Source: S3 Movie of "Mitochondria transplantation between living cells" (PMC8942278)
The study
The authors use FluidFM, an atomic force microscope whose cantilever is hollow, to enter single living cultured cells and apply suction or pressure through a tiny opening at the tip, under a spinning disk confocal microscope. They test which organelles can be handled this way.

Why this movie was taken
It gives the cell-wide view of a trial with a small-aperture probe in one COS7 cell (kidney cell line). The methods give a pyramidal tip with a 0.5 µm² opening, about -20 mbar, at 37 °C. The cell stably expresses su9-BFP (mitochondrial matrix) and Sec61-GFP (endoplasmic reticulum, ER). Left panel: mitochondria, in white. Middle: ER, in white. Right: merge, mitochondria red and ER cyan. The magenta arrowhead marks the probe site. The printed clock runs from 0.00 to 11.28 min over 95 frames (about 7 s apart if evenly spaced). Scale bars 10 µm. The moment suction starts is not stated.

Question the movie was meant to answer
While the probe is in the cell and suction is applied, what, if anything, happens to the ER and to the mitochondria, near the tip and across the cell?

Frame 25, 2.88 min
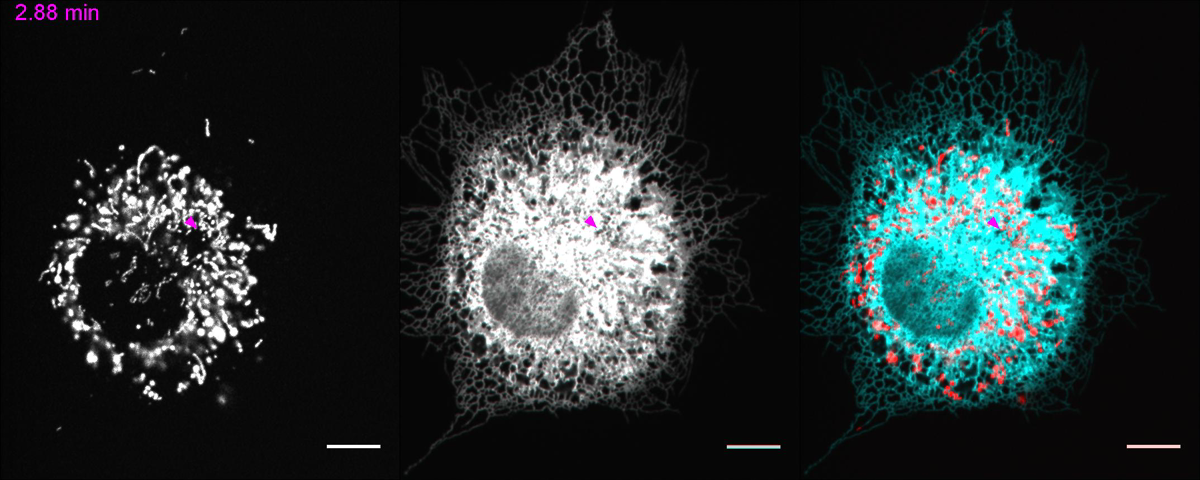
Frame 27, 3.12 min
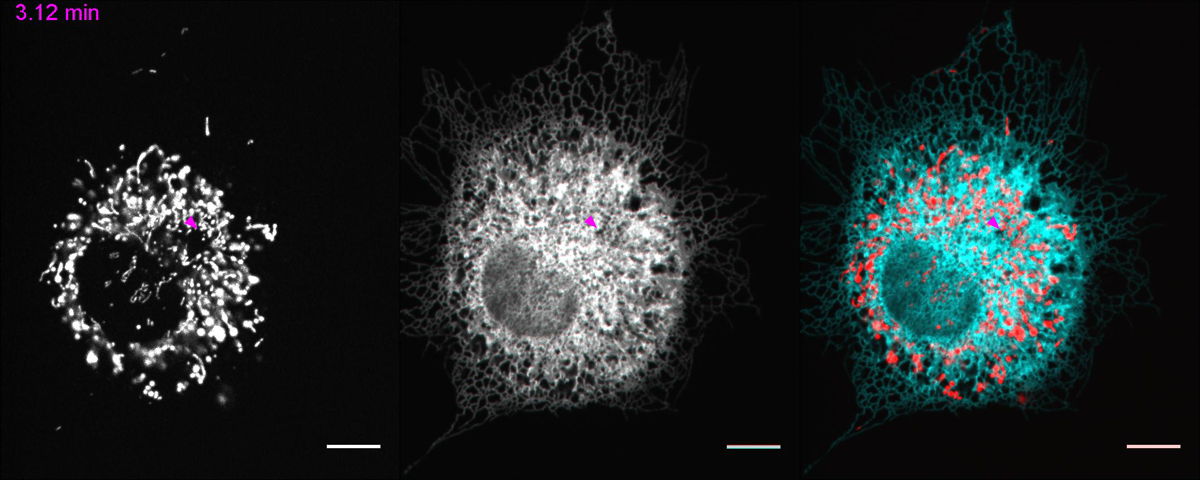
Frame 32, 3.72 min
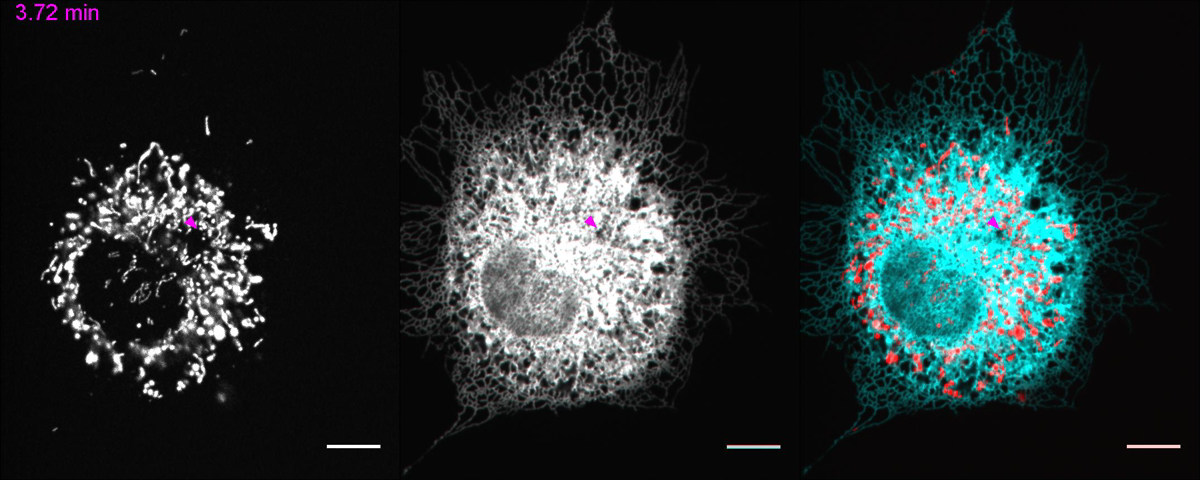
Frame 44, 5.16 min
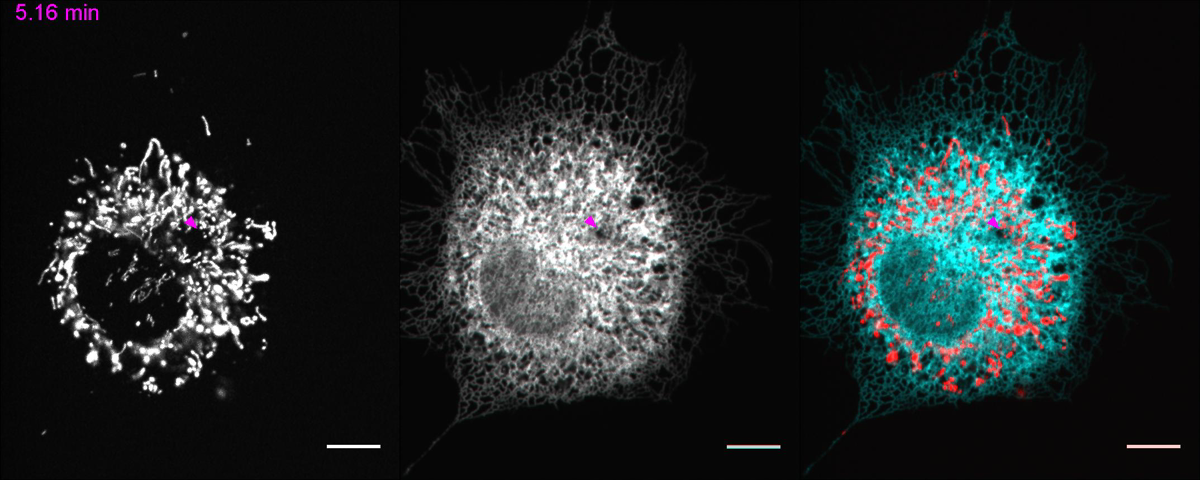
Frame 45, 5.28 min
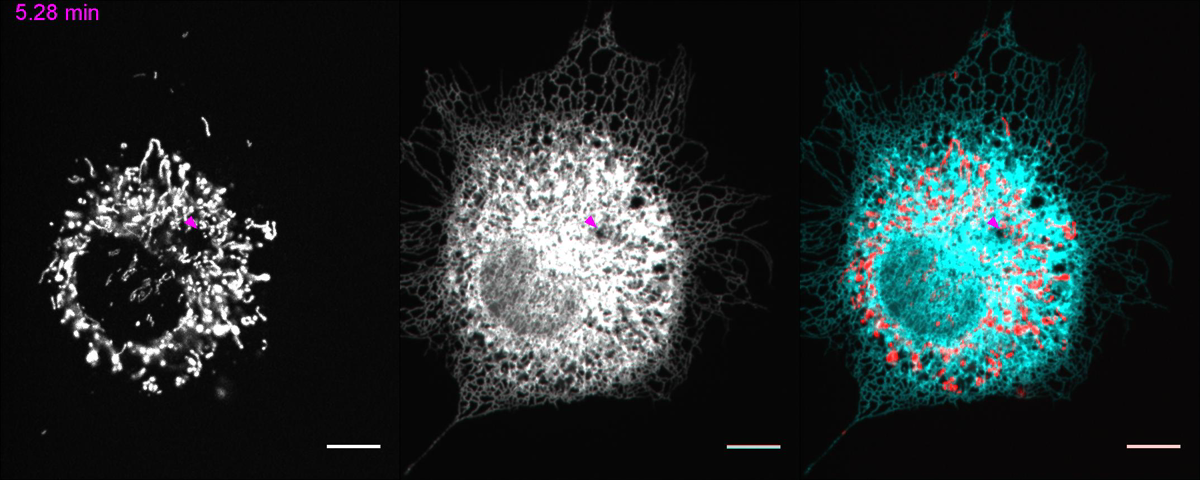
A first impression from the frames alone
Cell-wide mitochondrial rounding that partly reverses within minutes. Seen: many mitochondria shorten and round at about 1.7-2.6 min, without converging on the tip. They partly regain length by 5.16 min and more by 9.36 min. An isolated peripheral rod that looks short or split at 8.28 min is a continuous wavy thread by 9.36 min. Established knowledge: calcium loading or osmotic and membrane stress can make mitochondria pearl, and beads may stay joined by thin necks. Inference: a transient injury signal followed by membrane repair would give this course and would be a side effect of probing, not the result of suction. Focal change and light stress remain possible.

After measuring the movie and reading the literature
Some mitochondria shorten briefly as probe mark fades
In this one cell, about a third of the mitochondria that could be followed became shorter within 45 seconds, just as the dark mark left by the probe filled in, and the crowded cell body later looked less beaded, but isolated outer mitochondria did not round and the cause was not tested.

The tests that would name a cause cannot be run: this cell has no calcium signal, z-stack, unprobed neighbour or zero-pressure control. What follows is about shape only, in one cell.

The first reader saw mitochondria round throughout the cell at about 1.7-2.6 min and partly recover. Followed one by one, 11 of 36 shortened and 1 lengthened between frames 14 and 20; no other six-frame window shows net shortening. The direction holds at three thresholds but one is only borderline (11 v 3, p=0.057). A bulk blob measure of the cell body agrees: 0.111 before, 0.133 at frames 22-30, 0.105 by frames 60-66 and 0.097 at the end. So an onset in a minority is supported. Recovery rests mostly on the bulk measure; single mitochondria give a trend without a firm result.

The claim that it reached the whole cell and its outliers fails. Neither of two isolated rods rounded, mitochondria over the nucleus did not respond, and the rise is clear in 5 of 8 sectors. The peripheral rod that seemed split was folding. Another rod came apart at frame 44, during supposed recovery.

The timing points to the probe. The dark ER hole at the tip fills over frames 15-18, when shortening occurs. Whether the probe moved, pressure changed or the cell rose is inference. Plain defocus is not enough for the tracked objects, whose brightness is unchanged, yet cell-body brightness drops 11% with the bulk index. The controls also caution: in S7, S9 and S10 the bulk index drifts up as signal fades, and tracked objects lean towards shortening although distant networks stay mostly tubular. I put a real, limited shape change at 0.6.

A leak with calcium entry and repair is possible, no more. The paper's rupture movie rounds almost everything for good; its mild leak left distant mitochondria unchanged. Neither matches. A later, sharper deepening of the hole brings no second rise.

The paper calls the network unperturbed, while S3 Fig shows rounded mitochondria from this cell without comment. Reversible rounding after wounding is known in worm epidermis, over hours. What remains is one partial, unrepeated case (0 of 4 independent movies) of a known kind of response.

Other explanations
(1) Focus or height change, or segmentation bias, 0.35: evidence above; only a z-stack decides. (2) Transient leak, calcium entry and repair, 0.30: for, timing at a probe event, not centred on the tip; S8 shows calcium entry then rounding. Against, S8 is irreversible and near-complete; the paper reports that mild influx left distant mitochondria unchanged (n=14); flat and outer mitochondria spared here; no calcium data. (3) Mechanical load, cytoplasmic flow or osmotic change, 0.25: for, same timing. Against, no convergence on the tip, and the sharper deepening of the hole at frames 66-71 brings no second rise. (4) Light stress, 0.05: reverses under continued imaging. (5) Other or spontaneous fission-fusion, 0.05: division of rod C and ordinary turnover would fit. Within real change (0.60 = 0.30+0.25+0.05) versus light stress 0.05 and focus 0.35.

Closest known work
Nearest opened outside the source: PMC7044169. Wounding C. elegans epidermis causes rapid, reversible, calcium- and MIRO-1-dependent rounding; same idea, but recovery takes hours and the cause is tested. It cites Nemani 2018 for calcium-induced shape change over several minutes in HeLa and MEF cells (read only through that citation). PMC8942278 (opened): S8 cell-wide rounding after rupture, irreversible; S5 and S6 Fig, reversible pearling but local and within seconds. Abstracts only: PMC5679753 (AFM pressure and fission), PMC5140269 (calcium-mediated actin reset reversing in minutes), PMC5762872 (uncoupled mitochondria shorten without fission). Left as new: a partial, minutes-long version in one probed COS7 cell, cause unknown.

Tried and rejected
Raw threshold shape counts: shifted by the brightness jump at frames 6-7. First hole position and its distances: wrong, redone. 'Cell-wide' and 'including outliers': dropped. Rod splitting: a fold. S2 as a repeat: same cell (template match 0.94-0.95). Bulk index alone: not specific, since it drifts in S7, S9 and S10, so mitochondria were tracked singly; that tracker finds the obvious rounding in S8 (60 v 17). Its median axis ratio 14 to 25 does not rise for all objects (0.539 to 0.485, p=0.16), only for those elongated at the start (0.394 to 0.428, p=0.014), a subset open to regression to the mean; the 46-57 fall has no net shape change (10 v 10). A check failed on a syntax error.

